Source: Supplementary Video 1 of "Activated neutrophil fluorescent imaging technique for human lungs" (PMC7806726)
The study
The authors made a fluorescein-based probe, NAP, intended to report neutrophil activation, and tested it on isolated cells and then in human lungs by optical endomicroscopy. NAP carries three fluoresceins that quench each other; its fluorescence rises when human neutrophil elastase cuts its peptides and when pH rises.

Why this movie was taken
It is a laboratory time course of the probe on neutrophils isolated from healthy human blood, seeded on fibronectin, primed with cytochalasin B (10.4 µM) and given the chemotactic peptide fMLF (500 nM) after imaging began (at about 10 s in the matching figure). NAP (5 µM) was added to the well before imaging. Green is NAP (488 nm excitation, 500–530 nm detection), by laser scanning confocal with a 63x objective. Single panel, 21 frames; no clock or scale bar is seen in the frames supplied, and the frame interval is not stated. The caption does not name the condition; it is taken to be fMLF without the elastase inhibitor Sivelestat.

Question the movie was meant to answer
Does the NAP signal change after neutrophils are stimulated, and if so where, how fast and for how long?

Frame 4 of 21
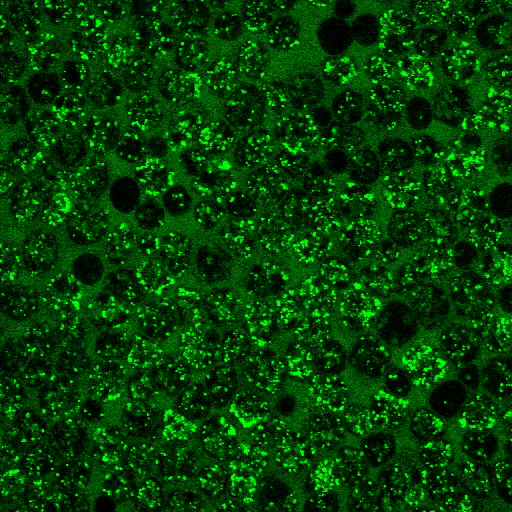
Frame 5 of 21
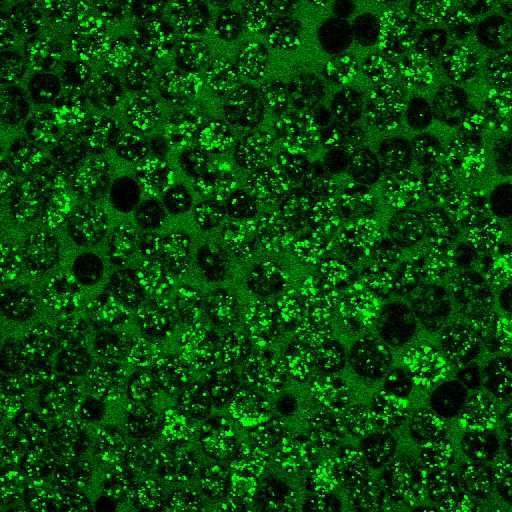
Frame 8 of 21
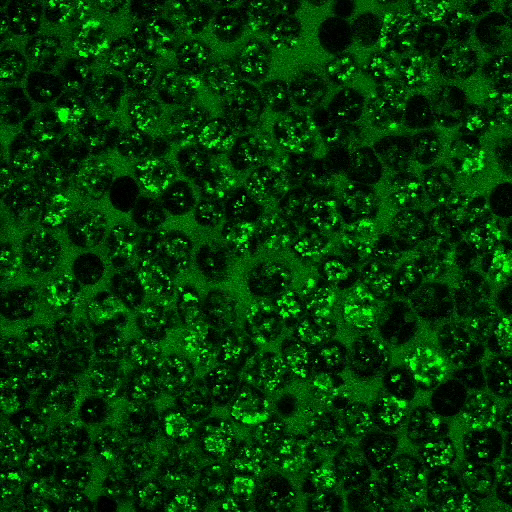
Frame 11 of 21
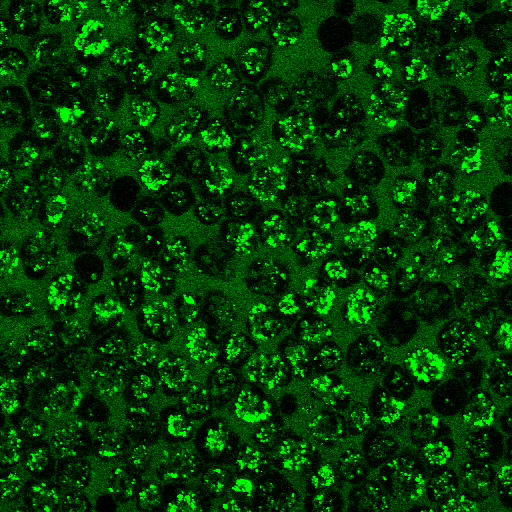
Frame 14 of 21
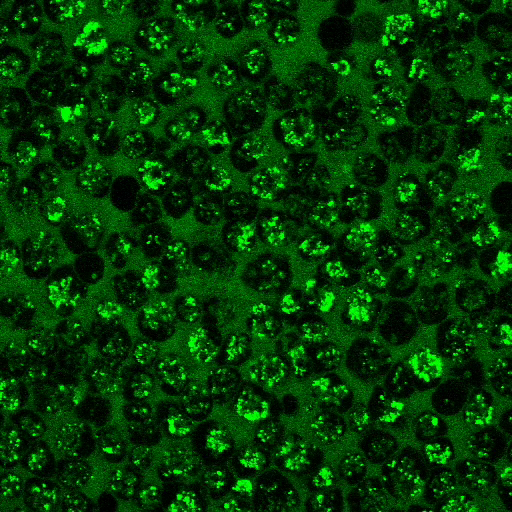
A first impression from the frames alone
Activated compartments gather into inner rings or one-sided caps although actin assembly is blocked. Seen: at frames 4 and 5 many fine NAP puncta are scattered across cell profiles; from frame 11 the same cells hold coarse clumps, open rings or caps, with a signal-free band at the periphery. Known: cytochalasin B blocks actin assembly but spares microtubules, and azurophil granules normally move outward to release. Inference: fused or swollen compartments may be drawn inward along microtubules, or confined around the nucleus by granule-granule fusion, so much of the activation would be internal rather than secretory. The inward direction is unexpected for degranulation. The focus change near frame 11 means a different optical section could mimic part of it.

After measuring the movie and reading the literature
Lit compartments draw inward in drug-treated neutrophils
After a chemical alarm signal, the probe signal in human neutrophils starts as scattered specks that coarsen and draw about a fifth closer to the cell centre in 32 of 34 measured cells of one movie, although Methods say the cells had been given an actin-blocking drug; what moves them was not tested.

The decisive tests of mechanism cannot be run here: there is one optical section, no DNA, membrane, granule or actin label, and no inhibitor movie. What follows is about the pattern.

After fMLF the neutrophils light up as fine specks across the cell profile. The specks then become coarse clumps lying further from the edge. In 34 responding cells with clean outlines, rim enrichment falls from 0.82 at frame 5 to 0.42 at frame 21 (down in 26/34), and the signal's spread shrinks in 31/34; the refocus at frame 11 contributes little. Matching each cell's pattern between frames gives a cumulative contraction to about 0.82, inward in 32/34, with the focus step omitted. Reversing time turns it into expansion; off-centre windows and 12 other cells show none; and it stops after about frame 16. Blur or fading without motion gives 0.98-1.00.

Several measurements limit this. Core signal does not consistently rise (15 up, 19 down) while the rim falls in 31/34, and from frame 11 to 21 the middle zone dims in 33/34, so loss or dimming contributes. Within single focus stretches, spread falls in only 21/34 and 20/34. Blur could account for coarsening in frames 8-10, though not readily in the sharp later frames. Caps occur in individual cells, but polarity has no clear trend (21 up, 13 down). A change of height specific to responding cells is not excluded.

The first reader's interpretation is partly supported. Clustering or fusion fits published electron microscopy of cytochalasin D plus fMLP neutrophils, which contain large vacuoles. Microtubule transport is untested. 'Unexpected for degranulation' is weak: the probe must be taken up and its signal is dynasore-sensitive, so ordinary inward maturation of endocytic vesicles would suffice.

The paper measures punctate area only. Fig 2C stops at 90 s with scattered puncta, while Fig 3E shows inner clumps after fMLF without remark. Fig S1 is a single time with ionophore. The other two videos are lung endomicroscopy.

The nearest paper opened, PMC8980940, reports azurophil granules moving to the nucleus after PMA along F-actin, with cytochalasin B leaving them evenly spread. What remains new is gathering after fMLF despite a stated, much higher dose, in one movie and with a different label. I call it a new case of a known kind. Fast volume imaging with DNA, membrane, CD63 and actin labels, comparing nocodazole with myosin inhibition, would decide.

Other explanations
1) Optical-section change or rounding of responders. For: sharpness drift 5-10 and refocus at 11; outlines hard to see at frames 4-5. Against: contraction continues over 11-16 at stable sharpness in 30/34 and is absent from other cells in the field; dark radii show no common change, though near a sphere's equator this gauge is insensitive. Main cause: 0.2.
2) Selective loss or dimming of outer compartments. For: rim down 31/34, core not consistently up; mid zone down 33/34 from 11 to 21. Against: simulated rim fading gives 0.98-1.00, not 0.8; visible ring shrinkage. Main cause: 0.15; likely contributor.
Within the inward-motion explanation, identity and motor remain open:
3) Ordinary inward maturation of endocytic vesicles meeting elastase, not azupophil granules reversing course. For: dynasore-sensitive signal. It weakens 'unexpected for degranulation'. About even with granule clustering.
4) Residual actomyosin contraction or cytoplasmic retraction rather than microtubules. No data either way.

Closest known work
Nearest: PMC8980940 (opened). After PMA, azupophil granules move to and fuse with the nuclear membrane at 15-20 min, guided by F-actin; 100 nM cytochalasin B left granules evenly distributed. Same: inward movement after activation. Differs: PMA not fMLF, granule markers not an uptake probe, and there cytochalasin B stopped it; here gathering is seen at a stated 10.4 µM. Left as new: inward gathering of elastase-reporting compartments after fMLF under cytochalasin B, in one movie.
PMC5504967 (opened): cytochalasin D plus fMLP on fibronectin gives multiple large vacuoles, suggested to come from granule-granule fusion; no time course of position.
PMC4707292 (opened): granule-granule fusion after PMA by colocalisation; no position.
PMC6131393 (opened): same group's related probe, puncta throughout cytoplasm; no later gathering in passages read.
PMC9492659 (keyword passages only): nothing relevant found.

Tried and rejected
Everything due to the frame 10-11 focus change: rejected. Blur-only coarsening: not excluded for frames 8-10; unlikely once sharp from 11. Rim fading only: rejected as sole cause. Estimator bias toward contraction: rejected by time reversal, displaced windows and other cells. Continued contraction to frame 21: rejected, none after about 16. Population capping: not a clear trend. A first dark-cell gauge had misplaced seeds and was discarded, then redone. Crowded cells were merged by segmentation; only 46 compact outlines kept, 34 responding. Videos 2 and 3 unusable. Nine searches found no report of this redistribution; they cover titles and abstracts of open papers, so older electron microscopy may be missed.

